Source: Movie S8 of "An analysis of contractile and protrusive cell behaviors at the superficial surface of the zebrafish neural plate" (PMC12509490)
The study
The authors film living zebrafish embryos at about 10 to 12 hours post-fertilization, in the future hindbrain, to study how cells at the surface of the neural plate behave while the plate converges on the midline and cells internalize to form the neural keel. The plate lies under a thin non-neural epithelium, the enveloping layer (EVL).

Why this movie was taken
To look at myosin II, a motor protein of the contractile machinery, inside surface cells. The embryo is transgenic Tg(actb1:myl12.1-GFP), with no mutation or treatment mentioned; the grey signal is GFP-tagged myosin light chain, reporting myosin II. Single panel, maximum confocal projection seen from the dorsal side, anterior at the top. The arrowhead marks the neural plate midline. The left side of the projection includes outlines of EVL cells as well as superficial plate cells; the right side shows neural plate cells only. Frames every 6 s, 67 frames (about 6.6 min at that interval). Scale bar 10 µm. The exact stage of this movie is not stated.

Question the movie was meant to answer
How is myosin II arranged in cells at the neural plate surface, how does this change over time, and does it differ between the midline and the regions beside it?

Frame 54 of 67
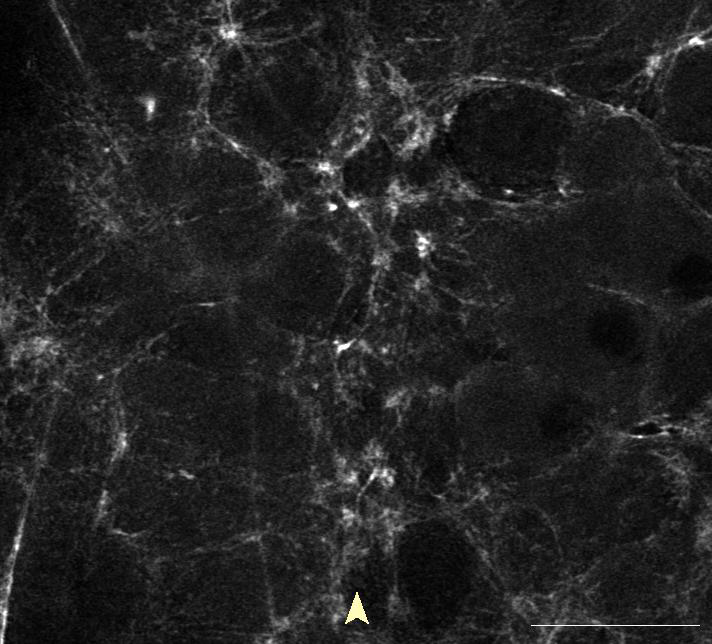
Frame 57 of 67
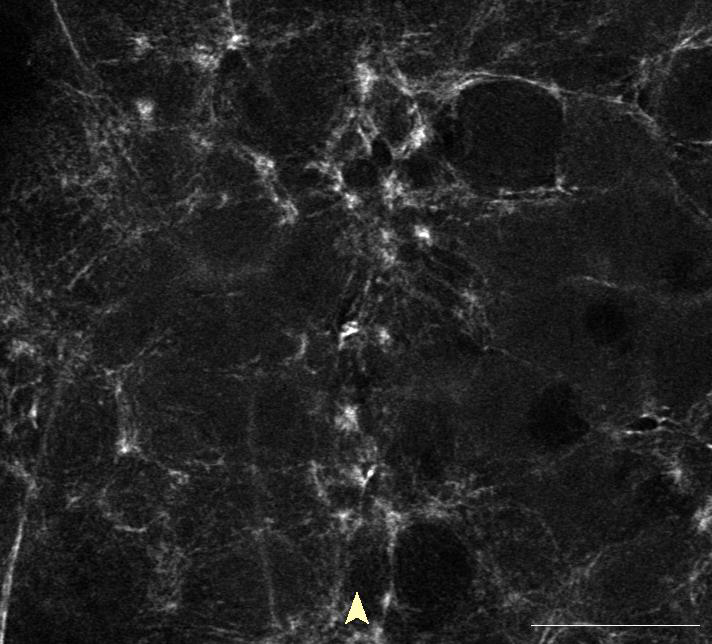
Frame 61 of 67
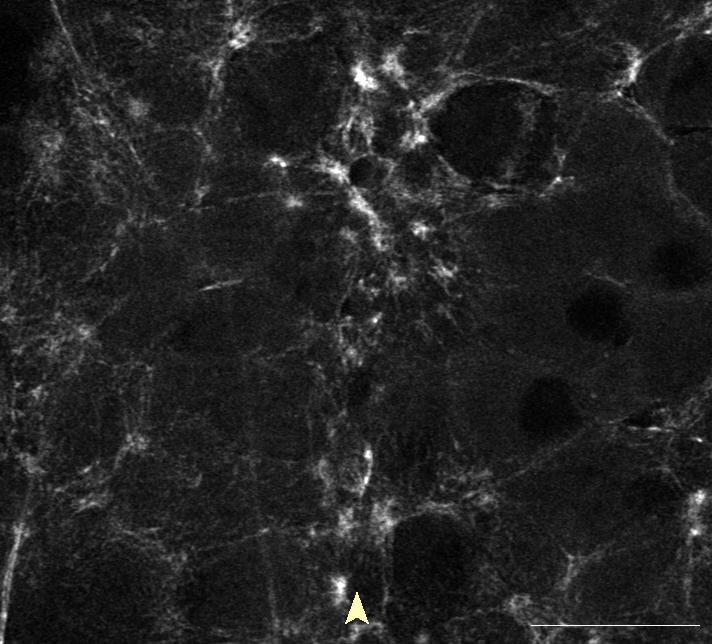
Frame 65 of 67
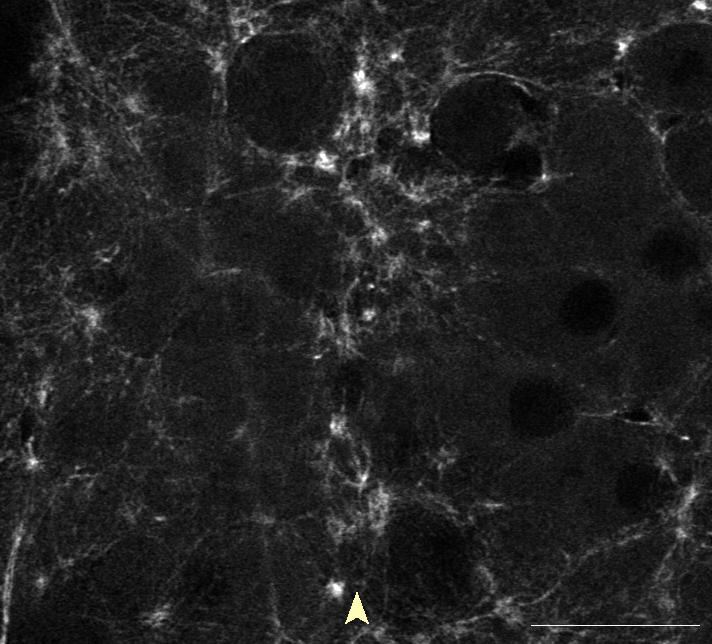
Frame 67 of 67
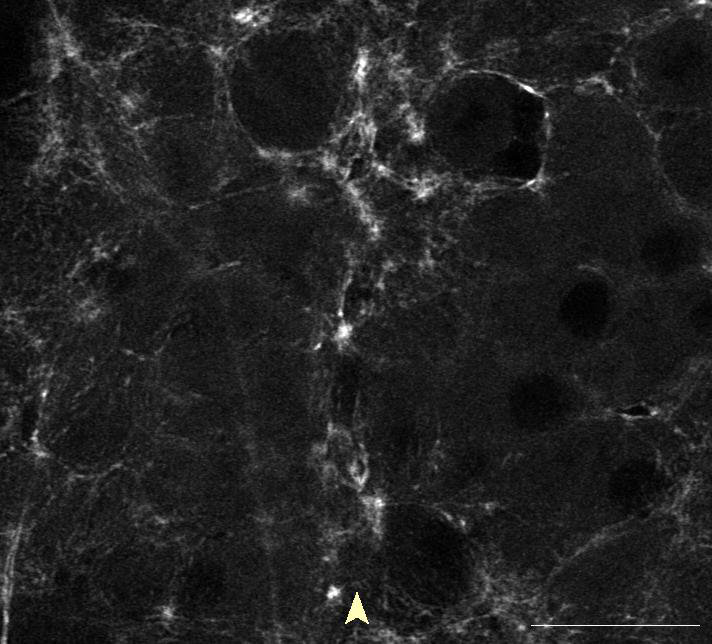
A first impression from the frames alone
A myosin crescent forms inside a clear domain and dissolves as an angular dark space opens on its lateral side. Seen: the domain is smooth and nearly free of myosin until about frame 59. A curved mesh band appears inside it at frames 61-63, then fades. By frame 67 a rounded body sits medially, with a sharp-cornered dark pocket beside it and myosin at the pocket's outer corners. Known from other cells: blebs expand without cortex, reassemble actomyosin, then retract. Inference: a bleb or whole cell surface recruits cortex, pulls toward the midline and leaves a fluid gap on its trailing side. If so, cell-cell contact at the plate surface is locally lost within tens of seconds. A focal shift could contribute.

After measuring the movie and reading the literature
Myosin arc appears before a cell-edge gap opens
In one cell of one living zebrafish embryo, a curved band of the motor protein myosin formed inside the cell's side and faded within about half a minute, while a dark gap, possibly fluid, opened just outside it and the cell's edge became rounded.

What decides this finding could not be tested: the movie is a projection, with no membrane marker, extracellular dye or separate depths. What follows is one event in one cell, ending with the movie.

At the zebrafish neural plate surface, cells move toward the midline beneath a stationary covering epithelium. One cell just right of the anterior midline shows a large clear area, 7-8 µm across. Over frames 60-64 a curved myosin band forms inside its lateral side; by frame 67 a rounded body lies medially and a dark, square-cornered pocket lies beside it. The change is far above noise: band signal rises about 70-fold from frame 59 to its peak at frame 63, when the pocket is only a tenth of its final area.

The band forms 1.2-1.5 µm inside the visible border, then moves medially, ending at the edge of the rounded body. The outer border moves no more than a nearby nucleus drifts. So the body appears to have withdrawn from its neighbour. The order resembles a retracting bleb, where cortex reforms before retraction. That is my best reading, at about even odds.

Several measurements speak against it. Of four dark pockets looked at in this movie, only this one had a clear preceding arc; one of the others lay on the medial side of the same clear area, so no lateral preference follows. The pocket opens first at a corner rather than along the band. The strip behind the band brightens before it darkens, as an overlying protrusion might look. The clear area had been dimming since about frame 46, and a dark core like a nucleus appears in the body at frames 63-64. Both fit a cell sinking or tilting through a thin projection. Against sinking, two nearby nuclei keep near-constant area as the pocket opens, though a third enlarges. Darkness does not prove fluid, because nuclei are as dark.

No other movie images myosin. Wild-type membrane-GFP shows dark patches that could be gaps or nuclei.

The paper already counts wild-type intercellular spaces, more in cdh2 mutants, shows extracellular spaces under the covering layer, and plots myosin as linear structures or foci. I found no arc preceding a gap in the passages read. The sequence is seen; that myosin caused the gap, or that contact was lost, is untested. It is best filed as a possible case of familiar cortical retraction.

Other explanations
1. This cell tilts or sinks through a thin projection, exposing a deeper gap (about 28%). For: nuclei emerge from about f49 and EVL outlines fade; the domain dims over f46-59; a dark core appears in this cell at f63-64; the largest frame-to-frame shift, about 1.8 px, falls at f63; one neighbour nucleus enlarges 596 to 1541 px over f61-67. Against: two other nuclei hold steady while the gap goes from 0 to about 1300 px; a band that peaks and vanishes is not expected from slow sinking.
2. A protrusion of the lateral neighbour or an EVL lamella passes over the domain and withdraws (about 14%). The paper shows medially directed protrusions over more medial cells. For: the strip behind the band reaches neighbour-like grey at f63-65. Against: the strip was domain-grey at f60-62, and the gap is not explained.
3. Mitotic rounding or a dying cell (about 6%). A cell divides in Cdh2 movie S2 but is about 15 µm across. The movie ends too soon to judge.
4. Intracellular vacuole (about 2%). Angular shape and myosin-lined corners argue against.

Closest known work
Nearest: PMC12509490 itself (opened, passages and figures): wild-type surface gaps, contractions and myosin states. Left as new: the order band-then-gap in one cell.
PMC4632591 (opened, passages): general bleb cycle; cortex reforms inside the bleb after 10-30 s, retraction over 1-2 min, thought to be myosin-driven. Same order; differs in being a model of isolated blebs, with cortex adhering to the membrane rather than 1.2-1.5 µm inside the visible border.
PMC6372647 (opened, passages): same tissue, myosin II needed for surface constriction; no bleb or gap opening in the passages returned.
PMC2994655 (opened, passages): blebs with cortex and membrane labels in zebrafish gastrula mesendoderm; different tissue.
PMC12273642 (opened, beginning only): blebs in zebrafish mesendoderm ingression; different tissue and stage.

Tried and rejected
Splice, bleaching or display jump: rejected; global mean 34-36 and frame differences about 10.5-11.8 throughout. Global xy jump: at most about 1.8 px per frame. Gap darkness as proof of fluid: rejected, nuclei are as dark. Lateral-side preference: not supported, since a small medial pocket appears at f54-60. Second arc-then-gap event in the top-right cell or midline clear domains: not found. Bright arcs on about 2 µm rings at far left: cause unknown, not comparable. Actin movies S4 and S6: frames sampled too sparsely, at a 15 s interval, to recognise the sequence, so not a negative result.

